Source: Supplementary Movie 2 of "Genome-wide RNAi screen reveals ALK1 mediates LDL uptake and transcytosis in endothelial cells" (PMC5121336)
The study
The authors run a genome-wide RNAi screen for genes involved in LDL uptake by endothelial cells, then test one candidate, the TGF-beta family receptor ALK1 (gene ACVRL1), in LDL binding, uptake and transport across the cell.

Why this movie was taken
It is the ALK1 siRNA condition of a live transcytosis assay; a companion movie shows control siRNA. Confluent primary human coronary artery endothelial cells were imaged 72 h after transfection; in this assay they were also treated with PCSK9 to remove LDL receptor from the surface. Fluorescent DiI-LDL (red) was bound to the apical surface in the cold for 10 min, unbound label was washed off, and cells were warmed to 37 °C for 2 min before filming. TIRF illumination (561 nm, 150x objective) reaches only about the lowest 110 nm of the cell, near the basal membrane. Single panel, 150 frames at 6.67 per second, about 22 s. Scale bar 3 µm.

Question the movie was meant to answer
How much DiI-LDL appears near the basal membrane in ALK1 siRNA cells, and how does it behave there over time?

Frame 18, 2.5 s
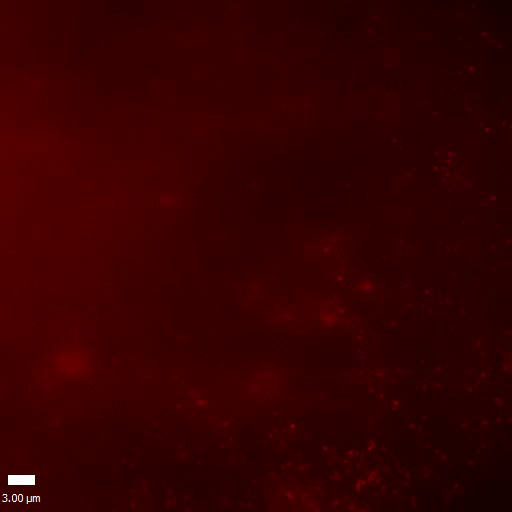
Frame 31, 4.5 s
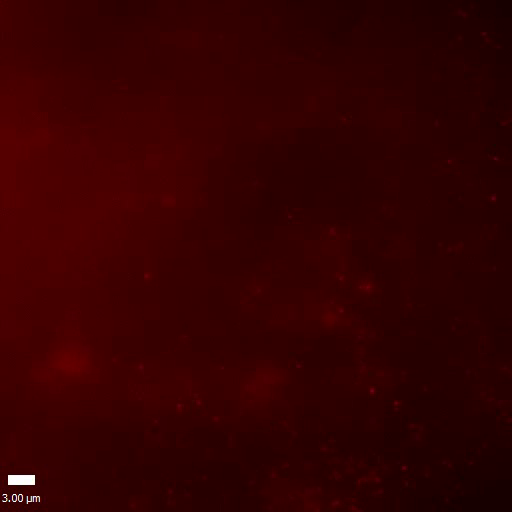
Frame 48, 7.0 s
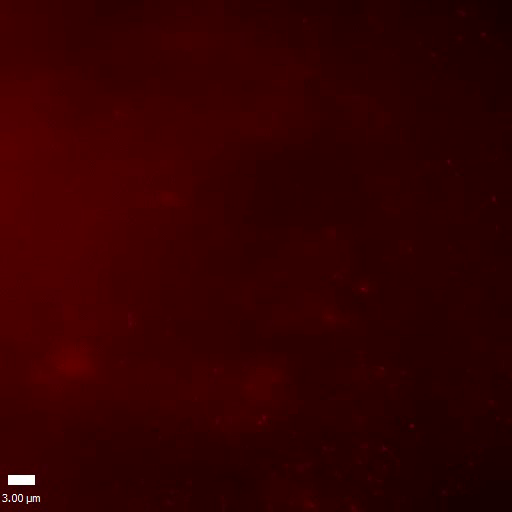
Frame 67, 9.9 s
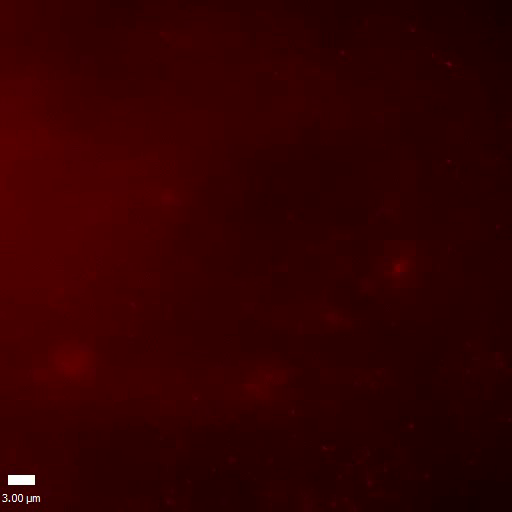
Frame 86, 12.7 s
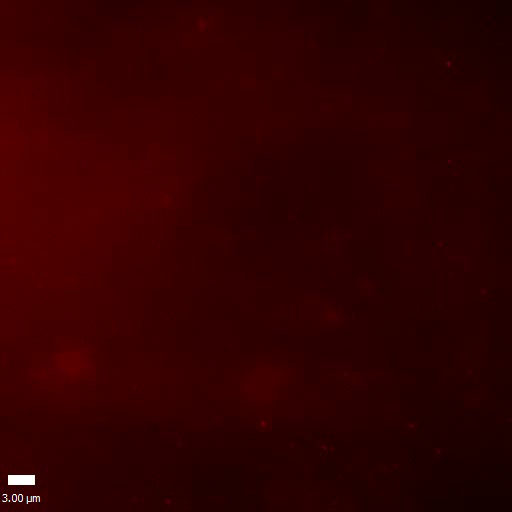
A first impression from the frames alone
One basal spot is occupied in most sampled frames from about 2.5 s to the end, with its signal dimming and recovering in place. Frames: a punctum lies at what looks like the same position at 2.5, 3.1, 4.5-6.3, 8.2, 9.4, 10.2 s and in nearly every later sampled frame to 22.3 s. It looks elongated at 10.2 s, paired at 10.8 s, bright at 13.9 s, weak at 16.5 s, bright again at 17.1-18.4 s, then faint. Nearly all its neighbours are lost by 7 s. Knowledge: TIRF signal changes steeply with depth, and caveolae or tethered vesicles can stay near the membrane for many seconds. Inference: this may be a docking hotspot serving successive carriers, or one firmly tethered carrier bobbing in depth. Fixed LDL on the glass explains the position but not easily the recoveries. If it is reused, late LDL delivery in ALK1 siRNA cells may be funnelled to a few sites.

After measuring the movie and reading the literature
One fixed LDL spot flickers but stays put
One spot of labelled LDL near the cell base stays in one place for the whole 22-second movie and repeatedly dims and brightens, but it never empties, so the movie cannot show that new vesicles keep arriving there.

What this movie cannot settle comes first: whether one LDL particle flickers or several take turns. That needs raw frames, two-colour LDL and stuck-LDL glass.

The spot is real. A DiI-LDL punctum lies at pixel (324,448) from the first frame to the last, above background in 150 of 150 frames. As puncta fell from 246 to 4, it remained the most constantly occupied late site. Its signal fell from 918 to 446, rose to 802 and dropped to 358 in ten-frame means. Coding distorts the record, since episodes begin on refresh frames more often than chance, but refresh frames alone still show a dip at frame 49 and recovery by 61. Some recovery is therefore genuine. The paired look is a dim neighbour, and the brightening at 13.9 s is a broad four-frame event ending at a refresh.

The hotspot reading is not supported. The site never empties, its position shifts at tested changes are no larger than at other times, no carrier precedes the rises at 105 and 119, and the gain at frame 93 is not kept. One immobile particle, with dye intermittency or slight depth movement, is sufficient; the cause is untested.

Some measurements go the other way. This is the only one of 112 long-lived sites in two movies with more than one in-place up-step, having three. A neighbour vanishes as the site brightens at frame 93. The site shows no net fading between frames 27 and 131, unlike a control spot that bleaches smoothly, though two other ALK1 sites also barely fade. Conversely, in frames 61-131 its slow variation, 1.9-fold, matches comparators at 1.7-2.1. The hotspot therefore keeps about 10%.

Brightening in place is not special to ALK1 loss: at least one up-step occurs at 5 of 34 sites here and 22 of 78 in control. Sites that truly disappear and return exist in both movies, but on refresh frames the excess is modest: 11 of 173 here against 6.5 expected, 27 of 274 in control against 12.2. Blinking could give the same. With one movie per condition nothing can be said about funnelling.

The source paper already treats stationary puncta as docked vesicles and scores sudden drops as fusion; Fig. 7 gives counts only, and Supplementary Fig. 7 shows LDLR loss. Secretion hotspots are known for post-Golgi cargo at regional scale. An inference worth keeping is that partial drops followed by recovery might be mistaken for fusion by such scoring; this was not tested.

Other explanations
1) Hotspot serving successive carriers, about 10%. For: points a-c above. Against: never empty; no lasting position change; no carrier seen before 105 or 119; no kept gain at 93. 
2) Compression alone, about 10%. For: late episodes start on refresh frames 0.20-0.23 of the time against 0.08 expected; down-steps 26 and 110 directly follow refresh frames; at 35 a neighbour at (331,440) brightens together with the site. Against: dip at frame 49 and return by 61 on refresh frames alone. 
3) Two particles unresolved, about 10%. For: discrete steps. Not testable at this resolution. 
4) Hot pixel: excluded, no spot at these pixels in control. 
5) Focus or laser change: disfavoured; step-to-step correlations between sites -0.12 to 0.14, although slow levels of some other sites correlate up to 0.91 through shared on/off timing; the focal site's highest is 0.45, with (449,161).

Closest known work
Nearest opened: PMC5121336 (source): same movie; stationary docked LDL vesicles are part of its method. What is left is only a description of repeated in-place brightening at 1 site. 
PMC5670330 (opened, passages): same assay for HDL in brain endothelium, measuring time stationary. Differs in ligand and cell. 
PMC12510203 (opened, passages): LDL TIRF transcytosis in LDLR-depleted HCAECs; number of basal vesicles falls while transcytosis continues. A keyword search for stationary, bleach, docked, hotspot found nothing. 
PMC6605799 (opened, passages): secretion hotspots near focal adhesions; closest to the hotspot idea, but post-Golgi cargo, HeLa, and regions rather than one spot. 
PMC3497283 (search result only, not opened): review of single-emitter blinking.

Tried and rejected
Hot pixel and focus. Codec-only cause: refresh-frame series and MPEG-4 simulation with constant, bleaching and stepped spots. The stepped spots were the positive control: steps remained visible but exaggerated, so step sizes are not quantitative. First simulation discarded: overlapping spots, poor quality control. Loose re-occupancy (86 and 150 pairs) rejected as mostly threshold fragmentation. An earlier statement that comparators lack up-steps was withdrawn: comparator (411,426) drops out and returns around frames 22-28, (493,198) has an up-step at 31, and 27 of 112 long-lived sites, focal included, show at least one. The earlier statement that no nearby carrier precedes any up-step was also withdrawn (frame 93).

